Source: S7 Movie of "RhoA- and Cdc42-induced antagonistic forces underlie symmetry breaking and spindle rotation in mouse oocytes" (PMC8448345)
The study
The authors collect mouse oocytes arrested in metaphase II, restart meiosis without sperm by a brief ethanol treatment, film them live at 37°C, and test which cell signals and forces control the position and orientation of the spindle during the division.

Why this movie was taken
It compares an untreated oocyte with oocytes given Bi-2536, an inhibitor of the kinase PLK1, added to the medium right after activation. PLK1 acts upstream of the RhoA cytokinesis pathway. Three oocytes are shown side by side: control (left) and two Bi-2536-treated (middle and right; the right one carries an extra label from the authors). Yellow is H2B-mCherry, which marks DNA (maximum projection of 20 confocal planes); grey is brightfield (a single plane). The spindle itself is not labelled. One image every 2 min; the printed clock runs from 0 to 126 min. Scale bar 10 µm.

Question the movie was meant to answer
Does inhibiting PLK1 change how the DNA moves and how the cell's shape changes after activation, and if so, how, and do the treated oocytes behave alike?

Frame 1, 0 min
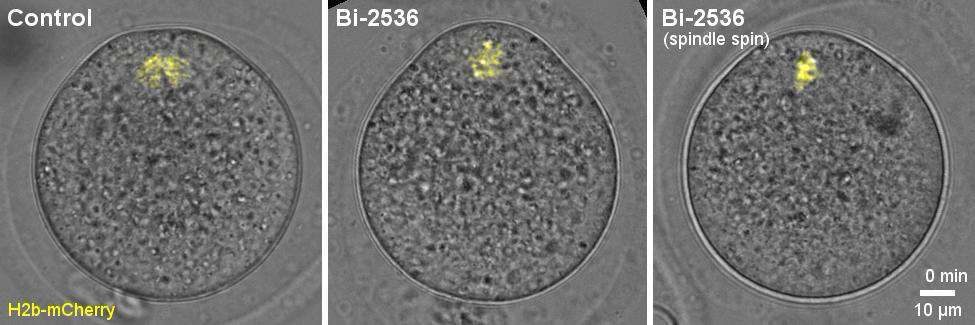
Each cell is a mouse egg paused in metaphase II, with sister chromatids still joined on a small spindle held beneath the cortex. In other work on these eggs, Ran-GTP around the chromosomes drives Arp2/3 to build an actin cap overhead, and a ring of myosin II surrounds it. The spindle normally lies parallel to the surface. Activation raises calcium, which triggers destruction of cyclin B and securin; the chromatids part and the spindle turns upright, so one set leaves in a tiny second polar body while the egg keeps its volume. Blocking PLK1, and with it probably Ect2-RhoA activation, tests whether this turning and the cortical reshaping need the cytokinesis pathway.

At 0 min all three eggs hold their H2B-marked DNA close to one pole of the cortex, and none shows a furrow or second polar body. In the right egg the DNA is a narrow plate roughly perpendicular to the nearby membrane, as expected for a spindle lying parallel to it. The control DNA is broader and two-lobed, which could be early chromatid separation or a tilted plate; the middle egg's DNA is a looser cluster. The cortex is slightly flattened over the control DNA and drawn into a broad bulge over the middle egg's, while the right egg is nearly round, so the eggs already differ in starting shape.

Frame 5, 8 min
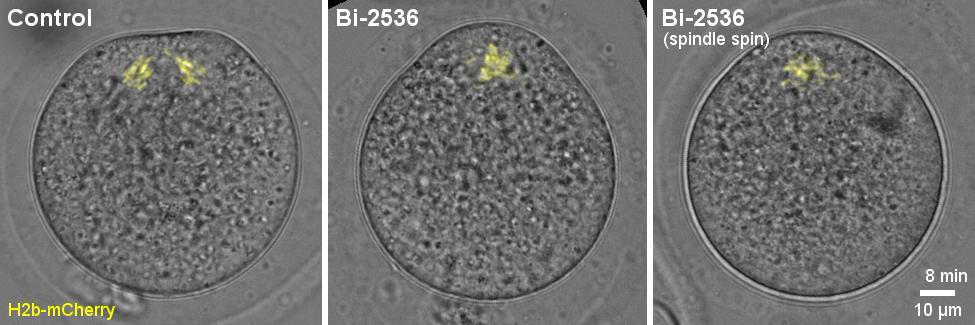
The control egg is in anaphase II with its spindle still lying flat under the cortex. Its two H2B-marked sets move from about 7 to 15 µm apart, fastest in the first 4 min or so, while staying at similar depths. The two lobes at 0 min were therefore early chromatid separation, not a tilted plate. The separation probably combines kinetochore fibre shortening with spindle elongation after securin and cyclin B loss. The egg has not yet chosen which set to expel; the cortex above has flattened further, perhaps through local actomyosin remodelling.

Neither treated egg has parted its DNA into two clear sets. The right egg's narrow plate spreads along the surface, mainly after 4 min, which could be ragged anaphase onset or a turning, loosening plate. The middle egg's cluster only broadens slightly. PLK1 also helps destroy the APC/C inhibitor Emi2 and supports kinetochore attachment, so the drug might slow or disorder separation, but later activation could also explain the lag.

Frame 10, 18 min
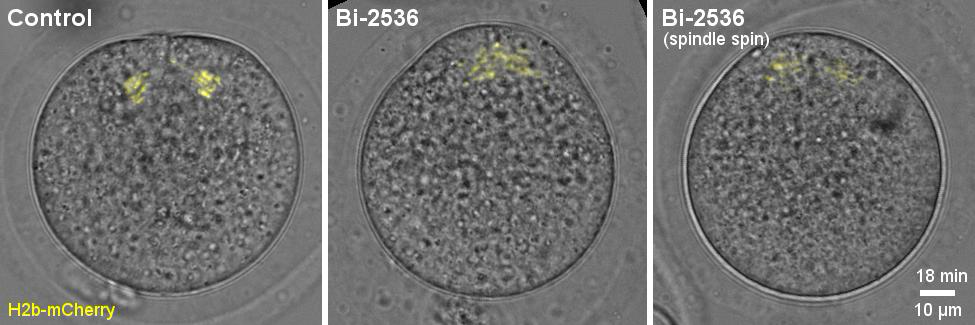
The control egg has begun cytokinesis while its spindle still lies flat. From about 12–16 min the cortex folds inward midway between the two chromatid sets, reaching roughly 7 µm deep by 18 min. This one-sided furrow probably forms where central-spindle signals activate Ect2-RhoA and myosin II at the nearest membrane; unilateral furrows above the midzone are known in activated mouse eggs (PMC3179692). The sets slow their separation, reaching about 20 µm apart, and both sink some 4 µm inward. The sinking starts about as early as the fold, and cytoplasm between the sets now streams inward at roughly 0.15 µm/min, so both may be carried partly by a flow set up by cortical contraction. A wisp of H2B-marked DNA lags beneath the furrow.

The right treated egg now parts its DNA into two loose sets about 17 µm apart, parallel to the cortex, so its earlier spreading was ragged anaphase onset. PLK1 inhibition has therefore not blocked separation here, though it runs several minutes late. No furrow forms between the sets and no inward streaming appears, as expected if RhoA activation is impaired. The middle egg's DNA scatters more widely without resolving into two sets, perhaps through poor attachments or a tilted spindle seen in projection.

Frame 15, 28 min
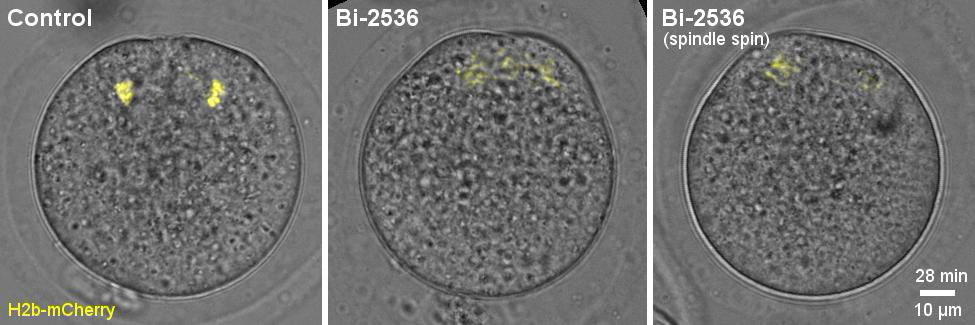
The control egg's one-sided furrow does not deepen. Its narrow cleft fades between about 20 and 24 min, leaving a broad, nearly flat cortex with a shallow dip. The fold has probably opened or relaxed, though it may have left the single brightfield plane. The two chromatid sets still move apart, from about 20 to 26 µm, and become smaller and brighter as the chromatin compacts late in anaphase. Both remain at similar depth, so the spindle has not turned and neither set is yet chosen for expulsion. The lagging DNA trails one set.

The right treated egg reaches nearly the same separation, about 25 µm, mostly because one loose set travels along the cortex while the other stays put. Anaphase spindle elongation therefore persists with PLK1 inhibited, still without a furrow. The middle egg's DNA spreads to about 30 µm in three loose clumps, perhaps from a disorganised spindle, while the bulge above flattens on one side. Neither treated egg's DNA compacts as tightly as the control's.

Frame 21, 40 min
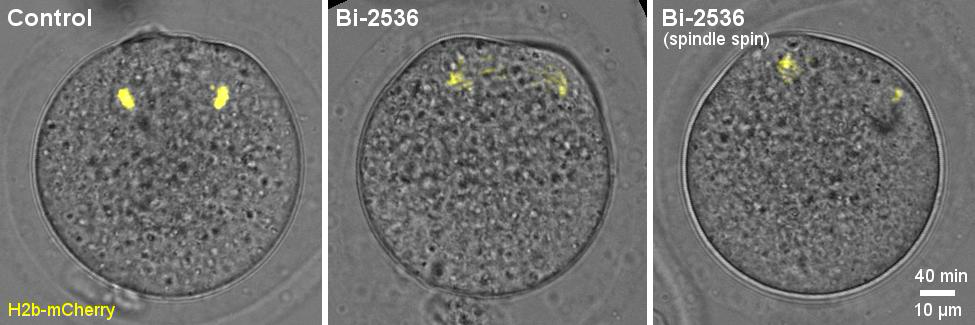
The control egg appears to be passing from anaphase into telophase with its spindle still lying flat. Chromatid separation almost stops, ending near 27 µm, while each H2B-marked set condenses into a smooth, dense mass and the lagging DNA draws in beside one set. The two masses tilt in mirror fashion but stay level, so neither is favoured for expulsion. From about 32–34 min the cortex between them swells into a low, DNA-free bump, centred a few micrometres from where the fold had been, toward one set. Local actomyosin contraction pushing cytoplasm outward could do this. Cytoplasm between the sets keeps streaming inward at about 0.2 µm/min, so a cortical or central-spindle drive persists although the fold has faded.

The treated eggs keep elongating but show no such streaming. In the right egg one set slides further along the cortex, taking the separation to about 32 µm, and both tighten, so compaction is delayed rather than abolished. The middle egg's clumps now resolve into two ragged sets about 30 µm apart with faint DNA between them, so its earlier scatter was probably slow, disordered anaphase with lagging chromatin. Its cortex bulges beside one set, but neither treated egg shows a clear furrow.

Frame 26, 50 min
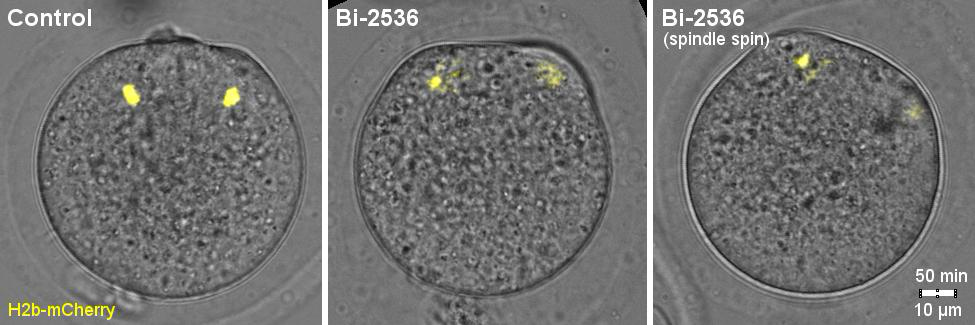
The control egg remains in a telophase-like state with its spindle lying flat. Its compact H2B-marked sets drift only slightly further apart, to about 28 µm, and stay level, while the last loose DNA fragment merges into the nearby mass. From about 44–46 min a thin dark line reappears exactly midway between the sets, running inward from beneath the cortex to about their depth. It could be the spindle midzone or a returning furrow seen edge-on, and it shows that the division plane persists. The cortical bump sharpens into a small DNA-free knob, and the cortex on the side of one set rises into a shoulder, perhaps through renewed local actomyosin contraction.

The right treated egg now behaves differently: both sets travel the same way around the cortex, turning the axis between them by roughly 10° as separation reaches about 34 µm. Its cytoplasm turns only 1–2°, so the spindle is probably sliding or turning as a unit without a furrow to anchor it. The leading set dims and spreads; the trailing one compacts. The middle egg's axis also changes, by about 7°, but its whole cytoplasm rolls about 9° the same way, so the egg has rolled and the spindle has not spun. One of its sets condenses to a dense focus trailing wisps, the other stays loose.

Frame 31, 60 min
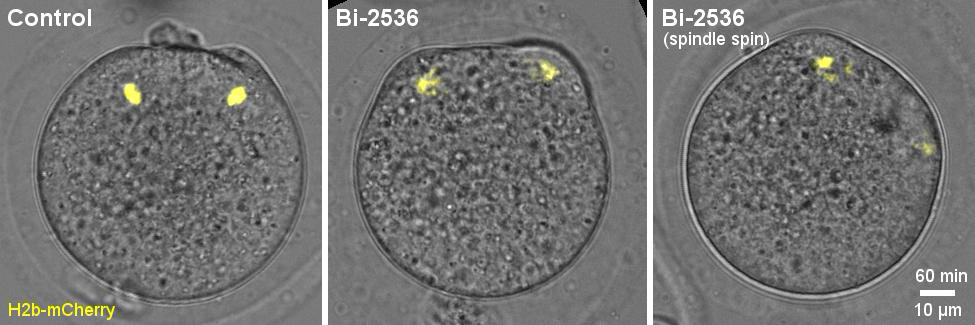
The right treated egg's two chromatid sets keep sliding the same way around the cortex, and the axis between them turns by roughly another 15°, faster than before. The leading set moves about 11 µm and the trailing one about 6 µm, so separation also grows to about 37 µm. The surrounding cytoplasm turns less than 2°, so the egg itself is not rolling enough to explain this. It is the coherent spin expected if a spindle, or its remnant, is pushed tangentially with no furrow to hold it. Chromatin-driven actin flow might supply the push. The cortical peak shifts along with the trailing set, consistent with DNA reshaping the cortex locally.

The middle egg's axis turns only about 3°, while its whole cytoplasm rolls about 6° the same way, so its sets stay nearly in place within the egg. They reach about 35 µm apart, one tightening while the other's dense focus loosens. PLK1 inhibition thus does not make every egg spin.

The control's compact sets remain level, near 30 µm apart, so its spindle has still not turned. The dark line midway between them is clearest at about 52–56 min, and cytoplasm there streams inward at up to about 0.3 µm/min, which neither treated egg shows. The DNA-free knob enlarges and the neighbouring shoulder rises, probably from continued cortical contractility.

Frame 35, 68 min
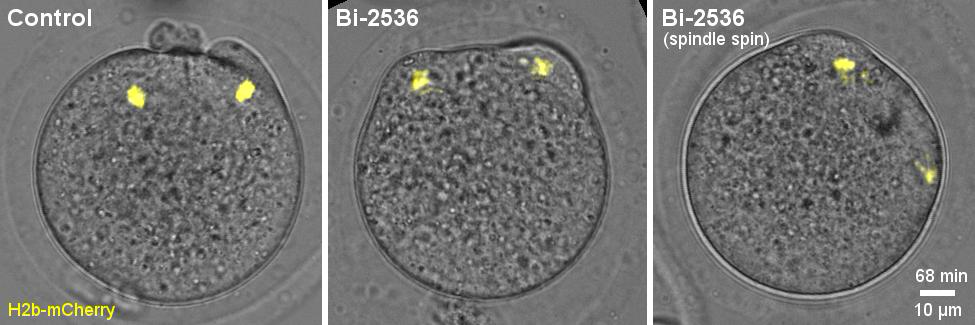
The control egg is showing the first sign of choosing between its two chromatid sets. The set under the shoulder moves about 3 µm outward while its partner stays at nearly the same depth, tilting the axis by roughly 4° after an hour of lying close to level. The change is small, no larger than a brief tilt at about 16–18 min that levelled out again, so it could still be a fluctuation. Over the favoured set, the shoulder swells into a rounded dome beside the DNA-free knob. The dome is probably the emerging second polar body, with local actomyosin contraction and chromatin-driven actin perhaps reinforcing a slight initial imbalance.

The right treated egg keeps spinning at a similar rate, about 12° more. Its leading set moves about 8 µm and its trailing set about 5 µm, and they end near 39 µm apart. The leading set re-forms a bright focus with wisps behind, so its earlier dimming was not lasting dispersal.

The middle egg's axis does not turn. Its cortex bulges more sharply beside one set, with a notch at the base, so PLK1 inhibition has not abolished all cortical deformation, although no furrow divides the sets.

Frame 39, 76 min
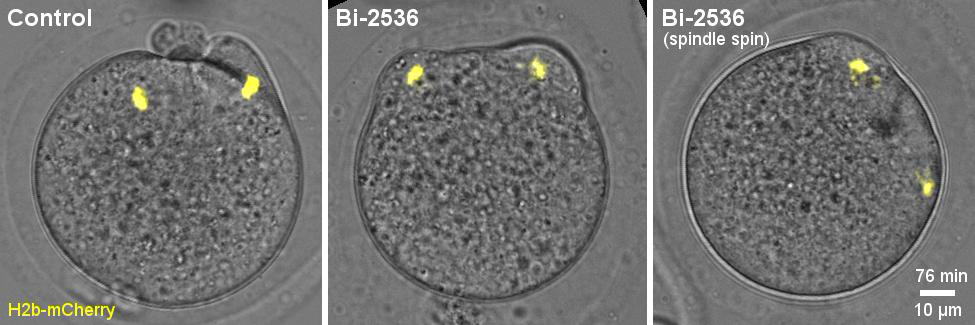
The control egg is strengthening its choice of which chromatid set to expel. The favoured set moves another 2 µm or so outward and reaches the base of the dome, which grows taller and broader, while its partner stays inside and drifts about 1 µm in the same direction. The axis tilts only about 3° more. Local cortical contraction and chromatin-driven actin probably pull this end out, supporting the dome as the nascent second polar body, although a sealed neck is not yet visible.

The right treated egg still spins, but more slowly, by roughly 7–8°. Its leading set moves only about 3 µm and its trailing set about 4 µm, so separation stays near 39 µm. Elongation has stopped while both ends keep travelling, which is the clearest sign yet of rotation as a linked unit. The cortical peak again follows the trailing set.

The middle egg's sets tighten slightly at nearly constant separation. Its cortex now also indents beside the other set, so both appear to sit within one broad protrusion, without a furrow between them.

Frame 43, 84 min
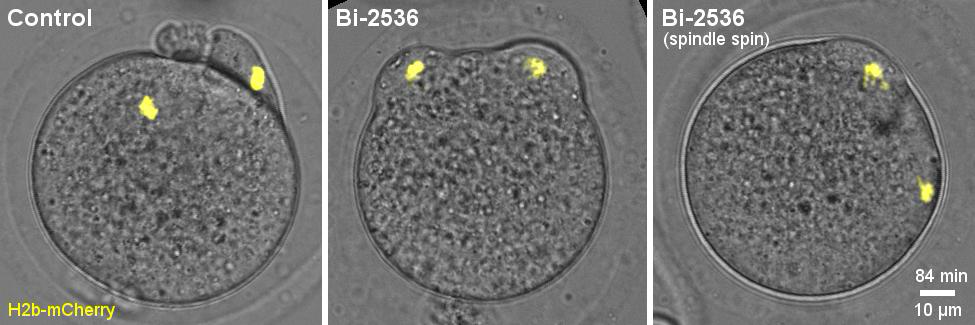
The control egg now commits one chromatid set to the second polar body. The favoured set moves about 3 µm outward and passes the dark boundary at the dome's base, which extends beneath it. Its partner moves 3–4 µm inward and toward the polar-body side at nearly constant separation, tilting the axis about 9°, faster than before. This opposed motion suggests a linked spindle remnant pivoting as the cortex tightens around one end, while inward streaming between the sets may help press the retained one down. The faint line midway between the sets, which could be its midzone, is lost by the end. Complete closure is not demonstrated.

The middle egg's sets stay level, about 35 µm apart, while the cortex dips slightly between them, so its broad protrusion is becoming two lobes, one over each set. Untreated eggs normally pass through a stage with two such protrusions, both rich in active Cdc42 and actin, before one is lost (PMC3690527). This egg probably reaches that stage but has no means of choosing.

The right egg turns only about 6° more. Its trailing set travels 4–5 µm while the leading set nearly stalls, slightly shortening their separation. The spin is losing drive or meeting resistance, or the link is slackening.

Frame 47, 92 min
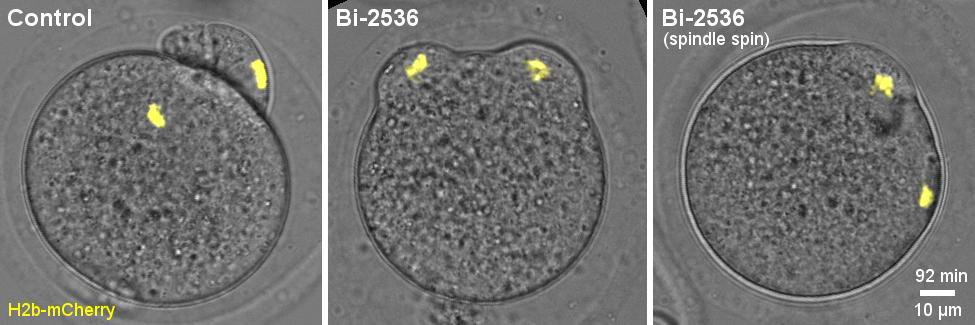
The control egg is closing off its second polar body. The favoured H2B-marked set, previously against the dark boundary at the dome's base, now lies clear of it against the outer membrane. That boundary runs beneath the whole dome to a notch on its far side, as expected for RhoA-driven constriction closing around the spindle's middle, although one brightfield plane cannot prove abscission. The retained set sinks about 2 µm and the axis tilts some 7° at constant separation, near 32 µm. The egg body also shifts about 2 µm away from the dome, probably pushed within its surrounding zona, so not all this movement is spindle pivoting.

The right egg's spin slows further, to about 3–4° more turning. Its trailing set moves about 4 µm while the leading one creeps 1–2 µm, shortening separation to about 34 µm. The two ends no longer move as a rigid unit, so the spindle link is probably slackening or disassembling.

The middle egg's level sets stay about 35 µm apart, and the dip between its two lobes deepens slightly without separating them.

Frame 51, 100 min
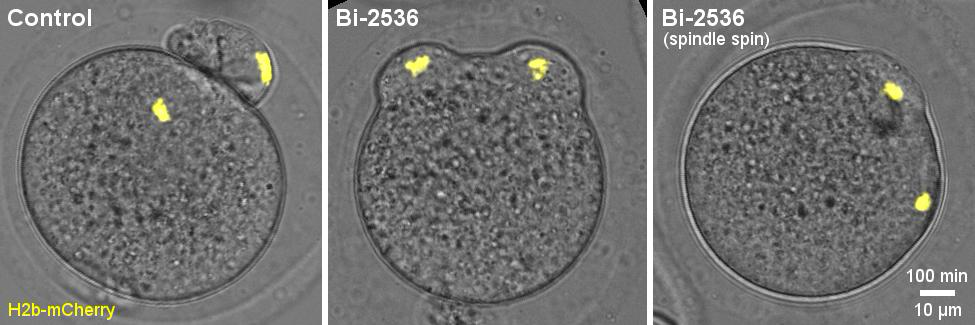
The control egg is still narrowing the base of its second polar body. The far-side notch cuts inward about 5 µm beneath the expelled chromatids, mostly by 98 min, leaving a sharper corner between dome and egg, as expected of a contractile ring closing. The pivot pauses: both H2B-marked sets move about 2 µm toward the polar-body side at constant angle and separation, near 32 µm. The retained set thus reverses its sinking, while the egg body drifts about 1 µm the other way. A spindle remnant still linking the sets could explain this shared motion. The inward streaming of cytoplasm has also died away, as if its drive ends once the constriction is nearly complete. Sealing remains unproven.

The right egg turns about 5° more, slightly faster than just before, so its spin has not ended. Its trailing set moves 3–4 µm and its leading set about 2 µm, narrowing the gap slightly to about 33 µm. By 96 min the trailing set has lost its wisps, and both sets become compact and rounded, probably in late telophase.

The middle egg hardly changes: two level sets, 35 µm apart, in two undivided lobes, a stable stalemate.

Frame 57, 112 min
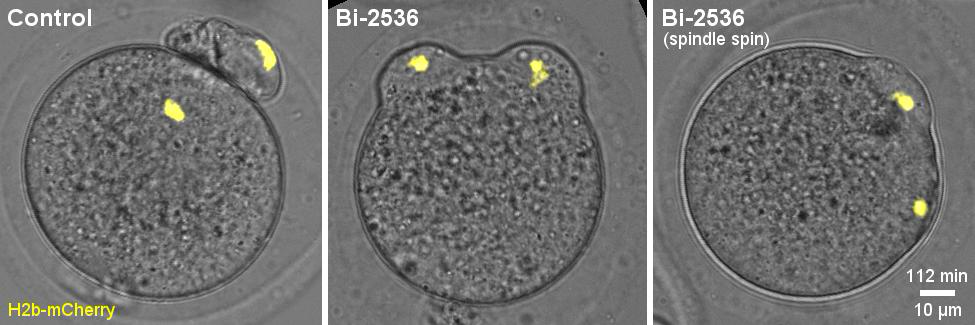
The control egg now looks largely separated from its second polar body. Its cortex runs as a smooth, continuous arc beneath the polar body, whose rounded base slides about 5 µm sideways over it. Such sliding suggests a nearly or fully closed neck, although one brightfield plane cannot prove abscission. The axis tilts about 9° more, but the sets no longer move as one. The expelled set shifts about 4 µm as it spreads along the outer membrane, while the retained, increasingly smooth set moves about 4 µm sideways within the egg. Their spindle link is probably weakening.

The right egg's slow spin continues, about 7° more. Its trailing set moves 4–5 µm and its leading set 1–2 µm, closing the gap to about 31 µm. The cortical bump follows the trailing set, strengthening the case for local DNA-driven cortical remodelling.

The middle egg remains undivided: one set rounds up while the other trails loose DNA inward.

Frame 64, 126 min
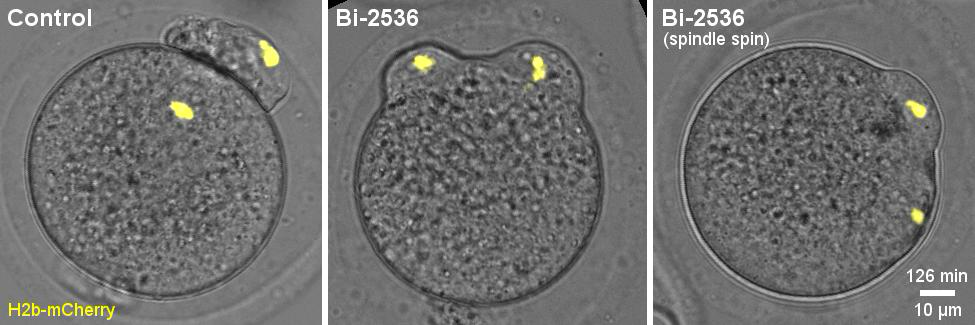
Only the control egg has resolved the division into a large egg and a separate-looking second polar body. Its cortex stays smooth beneath the polar body, which flattens and spreads another 3–4 µm over the egg, consistent with a closed neck though not proof of abscission. The H2B-marked sets stay about 30 µm apart, shifting only 1–2 µm, partly with the egg body.

The right egg's axis turns about 8° more, roughly 75° since 40 min, of which rolling of the whole egg accounts for only about 7°. The separation holds near 31 µm. The trailing set moves about 4 µm along the cortex and about 2 µm outward, into a dome that rounds up as notches sharpen on both flanks. The spin therefore continues while the cortex pouches out locally, perhaps driven by chromatin-induced actomyosin.

The middle egg remains two-lobed and undivided, with little turning. PLK1 inhibition thus spares chromatid separation and cortical deformation but not completed extrusion. Without a furrow, the sets may stay balanced or spin, perhaps depending on small initial asymmetries; two eggs cannot show how often.

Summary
A mouse egg completing meiosis II must expel one chromatid set in a small polar body. Chromatin-driven actin and RhoA-myosin contraction are known to shape its cortex, but neither is labelled here. In the control, chromatids separated along a flat spindle from 0 min. A one-sided fold appeared at about 12–18 min and faded by 24 min; a dark line marked the same midplane again from about 44 min. From about 10 to 90 min, cytoplasm between the sets streamed inward at roughly 0.2–0.3 µm/min, slackening at times. The sets compacted and stayed close to level, near 27–30 µm apart, until about 60 min. Then one moved outward beneath a swelling dome, and from about 76 min its partner sank; the inferred pivot was fastest at about 76–92 min. By 112–126 min the polar body looked separate, though sealing is unproven.

In both treated eggs chromatids separated later and more raggedly, and no comparable inward streaming appeared. The middle egg rolled bodily at about 40–68 min but kept two nearly level sets, which came to lie in two undivided lobes by 84–92 min. In the right egg both sets travelled the same way around the cortex from about 40 min, fastest at 50–68 min, ending with one beneath a dome.

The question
Partly answered. PLK1 inhibition did not prevent chromatid separation or all cortical deformation, but neither treated egg formed a furrow between its sets, reversed its streaming inward, or extruded a polar body by 126 min. The control turned one set outward and one inward (68, 92 and 126 min), tilting the axis by about 33°. Its late start is not abnormal: another untreated oocyte in the same study also waited about an hour. The treated eggs differed. The middle one's modest axis changes mostly followed rolling of the whole egg, and its cortex formed paired lobes. The right one's axis turned roughly 80° between 28 and 126 min, of which rolling explains about 10°, as its sets slid around the cortex. This fits a need for PLK1, probably through RhoA, in converting separation into one-sided extrusion. One control, two treated eggs and no spindle, actin or RhoA signal cannot establish frequency or mechanism.

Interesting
1. The right egg's spin is an orbit: both sets stay near the cortex and the axis stays roughly parallel to it, unlike the control's pivot. A furrow might normally anchor the spindle against tangential push. The geometry is fairly certain, the cause is not. Label microtubules and actin, then inhibit Arp2/3 once spinning starts.

2. Inward streaming began with the control's fold, ended as the polar body closed, and was absent in both treated eggs; the spinning egg even showed a weak flow the other way. Furrow contraction might drive it, and it might push the retained set inward. The difference is clear, the cause is a guess. Measure flow after inhibiting ROCK or Ect2, and after letting furrowing resume.

3. The middle egg's two lobes resemble the paired Cdc42- and actin-rich protrusions that untreated eggs form before one is lost (PMC3690527). PLK1 inhibition may stall this competition rather than cortical polarity itself. Confidence is moderate; imaging active Cdc42 and RhoA together would test it.

4. Treated chromatids separated late, by about 6 min in the right egg and 16 min in the middle one, with scattered DNA and slow compaction. PLK1 loss may also disturb Emi2 destruction or kinetochore attachment; in meiosis I its inhibition causes lagging chromosomes and blocks polar body extrusion (PMC4319955). Late activation or prior differences could also explain the delay. Compare Ect2 depletion with Bi-2536 while tracking cyclin B, kinetochores and spindle.

